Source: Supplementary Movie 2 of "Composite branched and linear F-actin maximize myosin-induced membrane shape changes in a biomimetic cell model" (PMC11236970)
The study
The authors build a minimal actomyosin cortex from purified proteins inside giant liposomes (no living cells). They vary the actin architecture (branched, linear or mixed), switch on myosin with light and measure what the actin and membrane do.

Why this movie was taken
It shows the branched-actin condition. Actin is nucleated by the Arp2/3 complex (25 nM), activated by membrane-anchored His-VCA (1.5 µM); no mDia1 is used in this condition. Skeletal muscle myosin II is held inactive by blebbistatin while actin assembles (more than 10 min in the dark), then 405 nm light, given at each frame, inactivates the blebbistatin. Three panels show the same mid-plane by spinning-disk confocal: left, membrane (fluorescent lipid, TopFluor PC); middle, actin (rhodamine-actin); right, overlay with membrane green and actin magenta. 21 frames, 6 s apart, printed clock 00:00 to 02:00 (min:s). The liposome is slightly deflated. Scale bar 10 µm.

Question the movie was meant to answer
After myosin is light-activated, do the actin distribution and the liposome outline change, and if so how, where and when?

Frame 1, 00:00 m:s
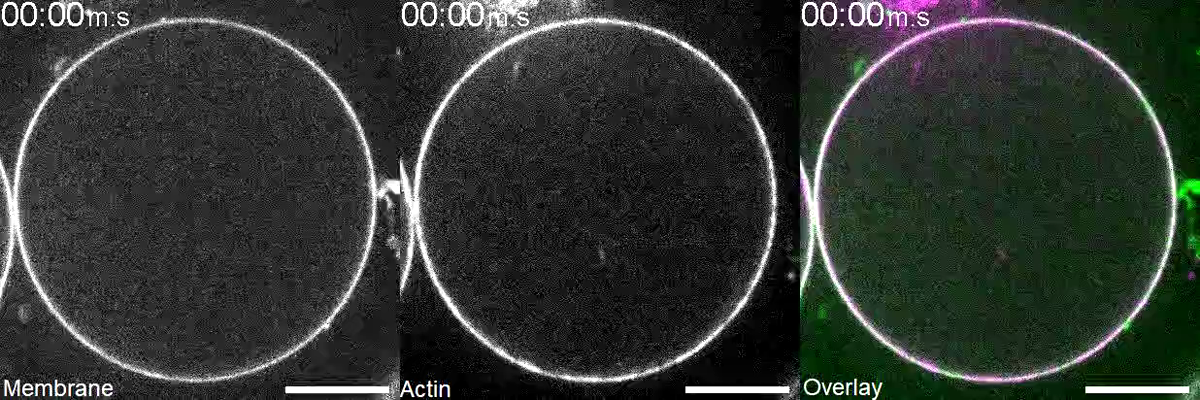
The liposome is a stripped-down cell cortex at rest: a lipid bilayer lined by a thin branched actin shell, with its motors probably still mostly blocked. His-VCA anchored to the membrane activates Arp2/3, which starts new filaments as branches on the sides of existing ones, so assembly is confined to the bilayer. The frame fits this, since actin forms a continuous rim that coincides with the membrane at this resolution. The lumen is dim apart from two small actin specks, one deep inside and one about 2.3 µm beneath the rim, roughly 60° around from where a neighbour touches.

Skeletal myosin II assembles into bipolar filaments that can pull on neighbouring actin filaments. Blebbistatin holds its heads in a weakly binding state, and 405 nm light, first given at this frame, destroys that block. Myosin is unlabelled, so its activity must be inferred from actin and membrane.

Actin is mildly uneven along the rim, with short actin-poor and actin-rich stretches but no break, so no contraction is evident yet. The outline is smooth and nearly circular, about 34 µm across. Slight deflation should leave spare membrane for bending, but none shows as a visible dent in this plane. A neighbouring actin-lined liposome touches one flank.

The test is whether myosin tension rearranges this shell, and whether the shell's attachment carries that force to the membrane.

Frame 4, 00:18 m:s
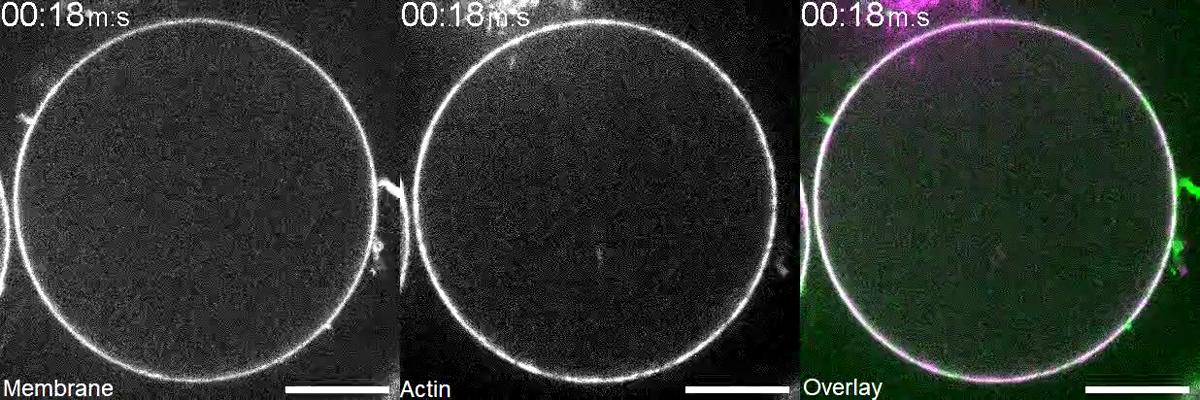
The cortex itself has not visibly responded in the first 18 s. Actin still forms a closed shell along the membrane, with the same mild unevenness and no growing cluster or gap, and the liposome stays round at nearly the same diameter. Four light doses have now been given, so some myosin is probably free of blebbistatin. Either too few motors are active, or they already pull but the branched, VCA-linked shell holds. Evenly distributed tension in an intact shell could build without showing in actin or outline.

The one actin structure on the move is the shallow lumenal speck, which has come from about 2.3 to 1.6 µm beneath the rim along a nearly radial path. It may be a loose actin clump drifting toward the shell, or one tethered to it and drawn in; the frames do not show a tether.

The neighbouring liposome has drifted off, leaving a gap of about 1 µm where the two touched. The flank has hardly changed shape so far, so it is too early to say whether the contact was pressing on it, and the separation is probably passive drift rather than contraction. The lipid tags and strands that move outside the liposome mostly carry little actin and are probably loose membrane remnants, not products of this cortex.

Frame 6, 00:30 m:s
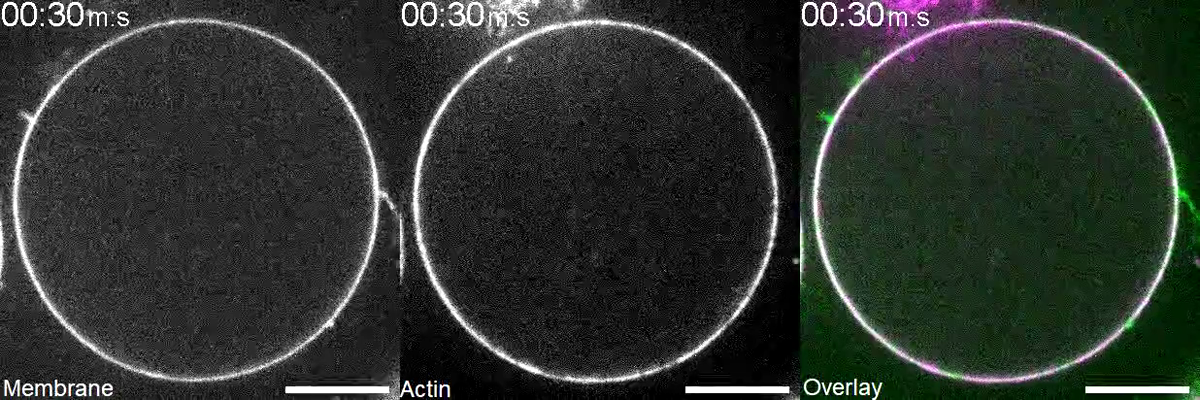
The branched shell shows no clear contractile response of its own 30 s after the first light dose, now with six doses delivered. Actin remains closed against the membrane, and its slight patchiness is no greater than the variation between neighbouring frames. No dent or bleb has formed, but the liposome has begun to lengthen slightly, by a little under 1%, along the axis through its former contact with the neighbour.

The shallow lumenal actin speck keeps closing on the shell. It is now about 1.2 µm beneath the rim, brighter and more compact, and has covered about a micrometre in half a minute without sliding sideways. So slow and steady a path suggests a large or tethered clump rather than a freely diffusing fragment, but whether myosin draws it in cannot be seen.

The quiet rim fits two explanations the movie cannot separate: active myosin may still be too sparse, or motors may already be pulling on a shell whose many branches and VCA links share the load. In either case, the network has not visibly torn or detached from the bilayer.

The deeper lumenal speck has faded almost from view, probably by leaving the focal plane. The neighbouring liposome keeps drifting away, and the lipid strand on the opposite flank flops about without deforming the membrane at its base, which supports reading both as passive motion.

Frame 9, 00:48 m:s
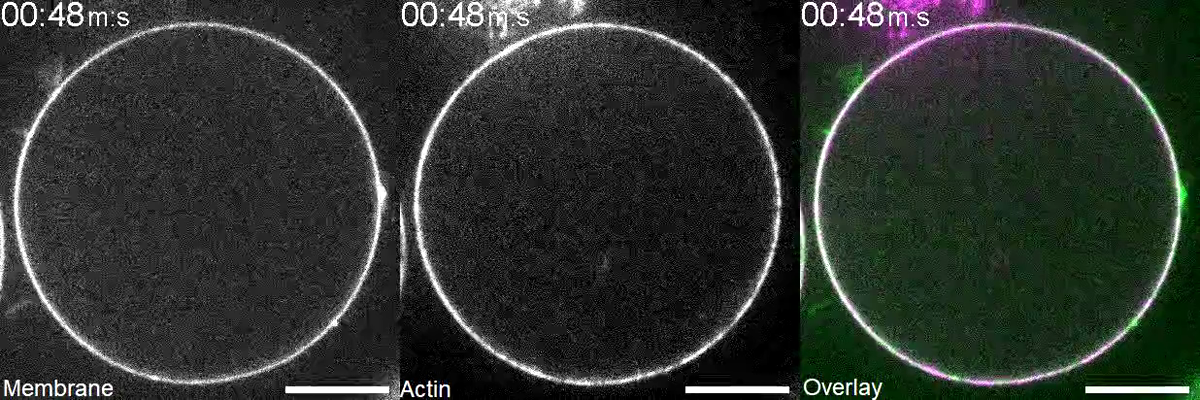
The cortex gains its first lasting local change: the shallow lumenal actin speck appears to merge with the shell. At 00:36 it still lies about 1.1 µm beneath the rim; by 00:42 it is gone from the lumen, and the rim at the same angle is brighter in actin and thickened inward. The patch is still there at 00:48. The lipid signal there does not rise and the membrane is not bent, so actin has been added on the inner face rather than membrane folded. Cortical myosin may have reeled the clump in, or it may have drifted there and been caught.

Elsewhere the branched shell holds after nine light doses, closed and against the bilayer. The liposome has become about 1% longer along the axis through its former contact, and about 0.5% narrower across it. This could be relaxation after the neighbour left or a slow shape fluctuation; it is not the inward denting expected of a contracting patch. The unlabelled myosin still leaves open that few motors are active.

The lipid strand on one flank has shortened to a compact, actin-poor knob on the membrane. It probably recoiled or swung out of the focal plane. The actin beneath it shows no local change, so cortical contraction is an unlikely cause. The deeper lumenal speck is faintly visible again, probably drifting back into focus.

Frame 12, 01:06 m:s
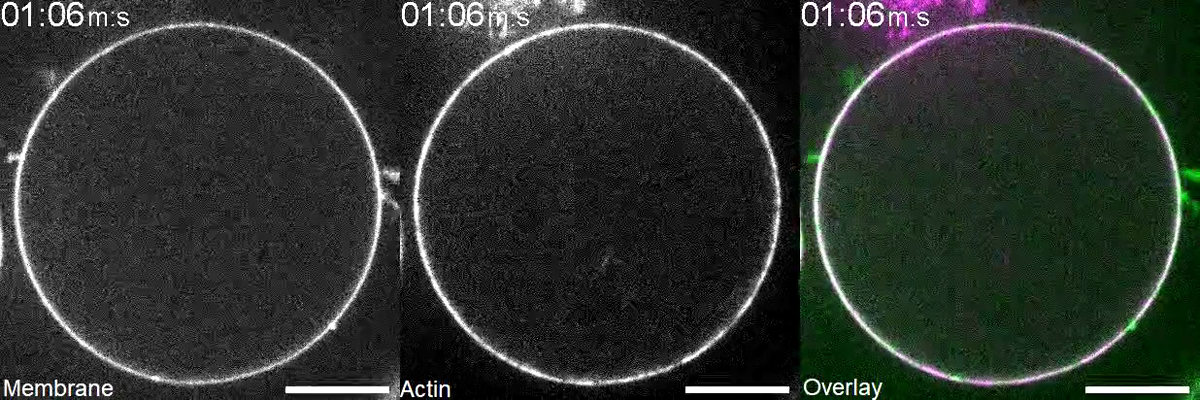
The actin patch added at 00:42 stays on the shell at 1:06, after twelve light doses, while the rest of the branched cortex shows no contractile response. The patch stays at its place on the rim, neither spreading nor visibly pulling neighbouring actin toward it, and the membrane over it remains smooth. A capture event followed by local retention fits this better than a contraction centre that recruits the shell around it.

Actin otherwise remains closed and membrane-hugging, and the slight elongation has stopped growing. With more light delivered, too few active motors becomes a somewhat weaker explanation, but unlabelled myosin keeps it open. If motors are pulling, so steady an outline would make sense: the lumen probably holds nearly constant volume over a minute, so even tension all around has little way to shrink the liposome. A larger response would probably need the shell to slip, tear or tighten unevenly.

The compact knob on one flank opens again into actin-poor lipid strands, and a short lipid stub comes and goes on the opposite flank. This favours strands swinging through the focal plane over lasting recoil. Actin and curvature beneath them do not change. The deeper lumenal actin speck also fades and reappears, consistent with drift in focus.

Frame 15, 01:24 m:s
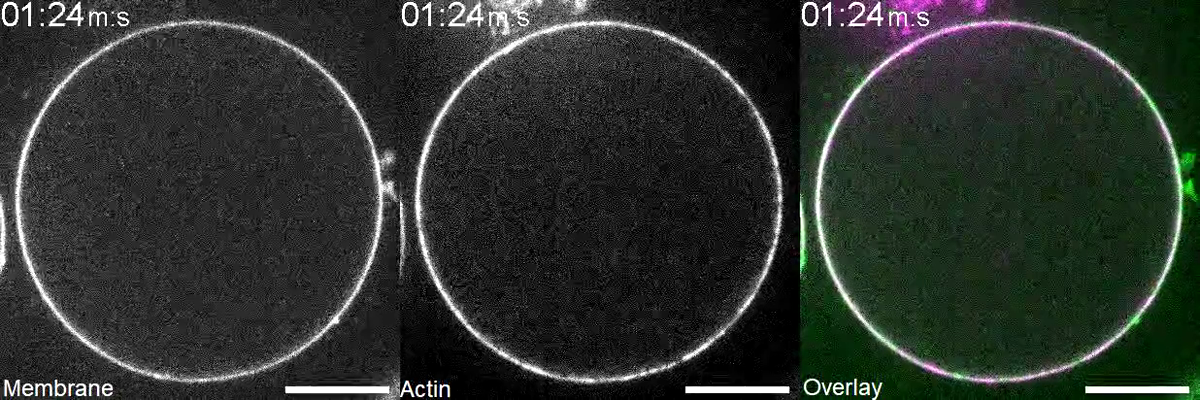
The branched cortex still shows no shell-wide contraction at 1:24, after fifteen light doses. Actin stays closed on the membrane, and the liposome keeps its slightly elongated outline and width. The actin patch left by the captured speck persists without growing or bending the membrane. A small lipid-rich, actin-poor spot also stays at nearly the same place on the rim, so nothing there hints at the cortex sweeping membrane along. That is weak evidence, because the spot may be outside debris and the bilayer is fluid beneath its anchors.

The absence of a wider response remains compatible with sparse active motors or with evenly shared tension. Continued light makes the first somewhat less likely, but only if each dose frees more myosin.

The neighbouring liposome swings slightly closer and then away again, so its motion is not a steady retreat, which supports passive drift. The lipid stub facing it disappears, and the strands on the opposite flank ball up and loosen again, without any lasting change in the actin or curvature beneath. The deeper lumenal actin speck has almost vanished again, probably out of focus.

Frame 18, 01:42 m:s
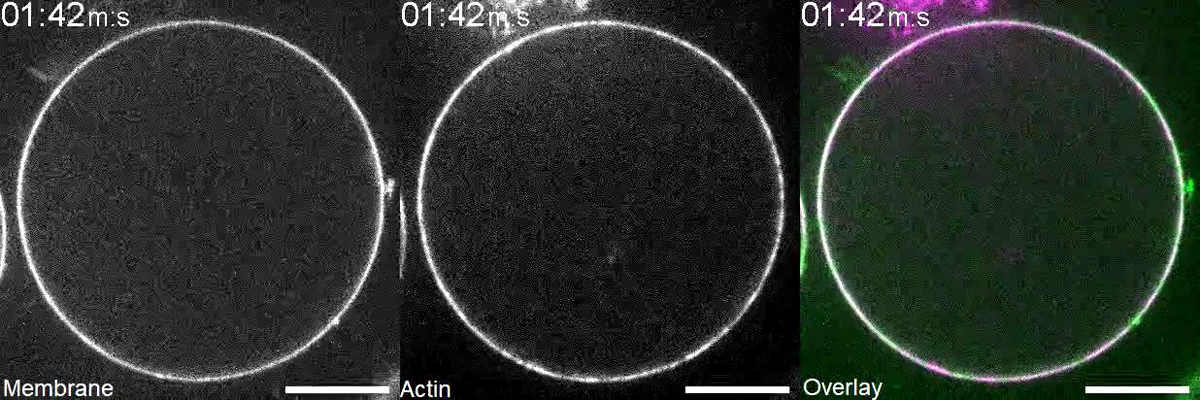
The branched cortex still does not visibly contract as a whole at 1:42, after eighteen light doses. Actin remains a closed shell against the membrane, and the liposome keeps its outline and width. The whole liposome shifts sideways by only about 0.2 µm, which looks like passive drift because both flanks move together.

The patch left by the captured actin speck persists, and another short stretch, nearly opposite the external actin, is also slightly richer in actin than in membrane. Neither visibly drains its neighbours. The second stretch was present from the start, so it is probably unevenness in the shell rather than myosin-driven clustering. Its fixed spacing from the lipid-rich spot gives no sign of actin sliding along the membrane, as would be expected if the links and branches hold, or if too few motors pull.

The faint deeper speck in the lumen returns without a matching gap in the rim. Outside, the actin-poor lipid strands briefly ball up and loosen again, leaving the membrane beneath unbent.

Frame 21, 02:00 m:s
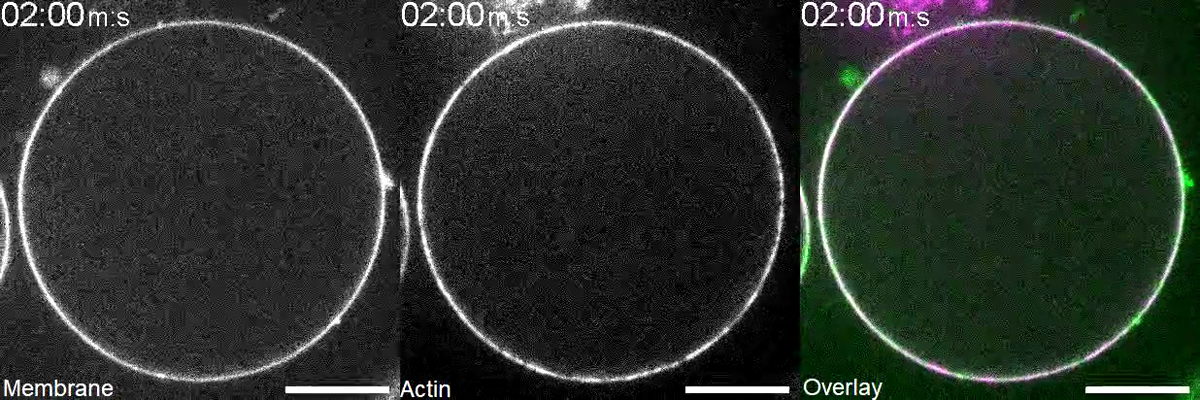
The branched cortex ends the movie without a shell-wide contractile response. Two minutes and 21 light doses after the start, actin still lines the whole membrane in this plane, about 15% dimmer in a way that bleaching would explain, and the liposome keeps its outline and width. The patch left by the captured speck remains, and the other actin-rich stretch and the lipid-rich spot nearly hold their places, so the shell shows no flow or tearing.

The shell may resist myosin because branches and VCA anchors spread the load and limit filament sliding. In flat reconstituted networks, Arp2/3 branching hinders myosin thick filaments from walking and suppresses contraction, whereas formin-nucleated networks contract, including when 405 nm light is used to inactivate blebbistatin [PMC9669029]. Even tension could still be present here, since the enclosed volume resists shrinkage. Sparse active or poorly engaged motors remain possible. Telling these apart would need labelled myosin or a tension measurement in this liposome, and changes outside this mid-plane could be missed.

The neighbouring liposome drifts back by a few tenths of a micrometre without touching. The deeper lumenal speck fades again. External lipid remnants bunch and spread within single frames, leaving the actin and curvature beneath unchanged, which again fits passive motion.

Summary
The liposome is a minimal cortex. Membrane-anchored VCA activates Arp2/3, which builds branched actin at the bilayer, and light should free myosin II to pull on it. At 00:00 actin forms a continuous, mildly uneven rim on the membrane of a nearly round liposome about 34 µm across, with two small actin specks in the lumen. Through 21 light doses to 02:00, actin stays a closed shell without flow, tearing or detachment, and the membrane forms no dent or bleb. One local change occurs: the shallower speck moves from about 2.3 to 1.1 µm beneath the rim between 00:00 and 00:36, then disappears at 00:42 as an actin-rich patch appears on the shell at the same angle and persists. The outline lengthens by about 1% along the axis through the neighbour contact and shortens by about 0.7% across it, mostly between 00:18 and 00:54.

Branches and anchors may spread the motor load, or enclosed volume may hide even tension. Too few active or engaged motors could give the same picture, because myosin is unlabelled. Outside, a touching neighbour separates by 00:18 and then hovers 1–2 µm away, and actin-poor lipid strands flop about, probably passively.

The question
Largely no: the shell does not contract and the outline does not dent within two minutes in this plane. The actin distribution changes at one site, about 60° around the rim from the neighbour contact, where a lumenal speck joins the shell at 00:42. The mean radius rises by only about 0.2%, and the small elongation is not the inward pull expected of contraction. Actin dims by about 15%, as bleaching would give, and its unevenness rises modestly.

The movie answers the descriptive question for this liposome and plane, but the mechanism only partly. In the same study, under the same light schedule, a mixed-architecture liposome dents by about 00:18 and a formin-only liposome gathers its actin into caps, so the light can evidently set myosin to work. It does not prove that myosin was active in this liposome, whether tension rose, or that branching caused the resistance. Changes out of plane or after 02:00 could be missed.

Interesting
1. A lumenal actin speck approaches the shell nearly radially and leaves an actin-rich patch there. Cortical myosin may have reeled in a tethered clump, or a drifting clump may have been caught. Confidence is fairly high that it merges, since the speck vanishes within one 6 s step as the rim brightens there, but low about the cause: movement may have begun before much myosin was free. Labelled myosin, z-stacks and a no-myosin control would test it.

2. The liposome elongates by about 1.5% in aspect ratio as its neighbour leaves. The change exceeds the measurement scatter and appears in both channels. Contact may have flattened it, but a second branched liposome in the study, with no visible neighbour in contact, widens by a similar amount. A slow shape fluctuation, a focal shift or weak cortical activity is also possible. Three-dimensional contours with no-light controls would help.

3. Actin-rich, actin-poor and lipid-rich places keep their spacing on the rim and shift together by only about 1–1.5°, or 0.3–0.5 µm. The shell may be linked well enough to stop sliding, or too weakly pulled to slide. Confidence is moderate that they persist, low about why. Actin and lipid photobleaching recovery, and varied VCA density, would test it.

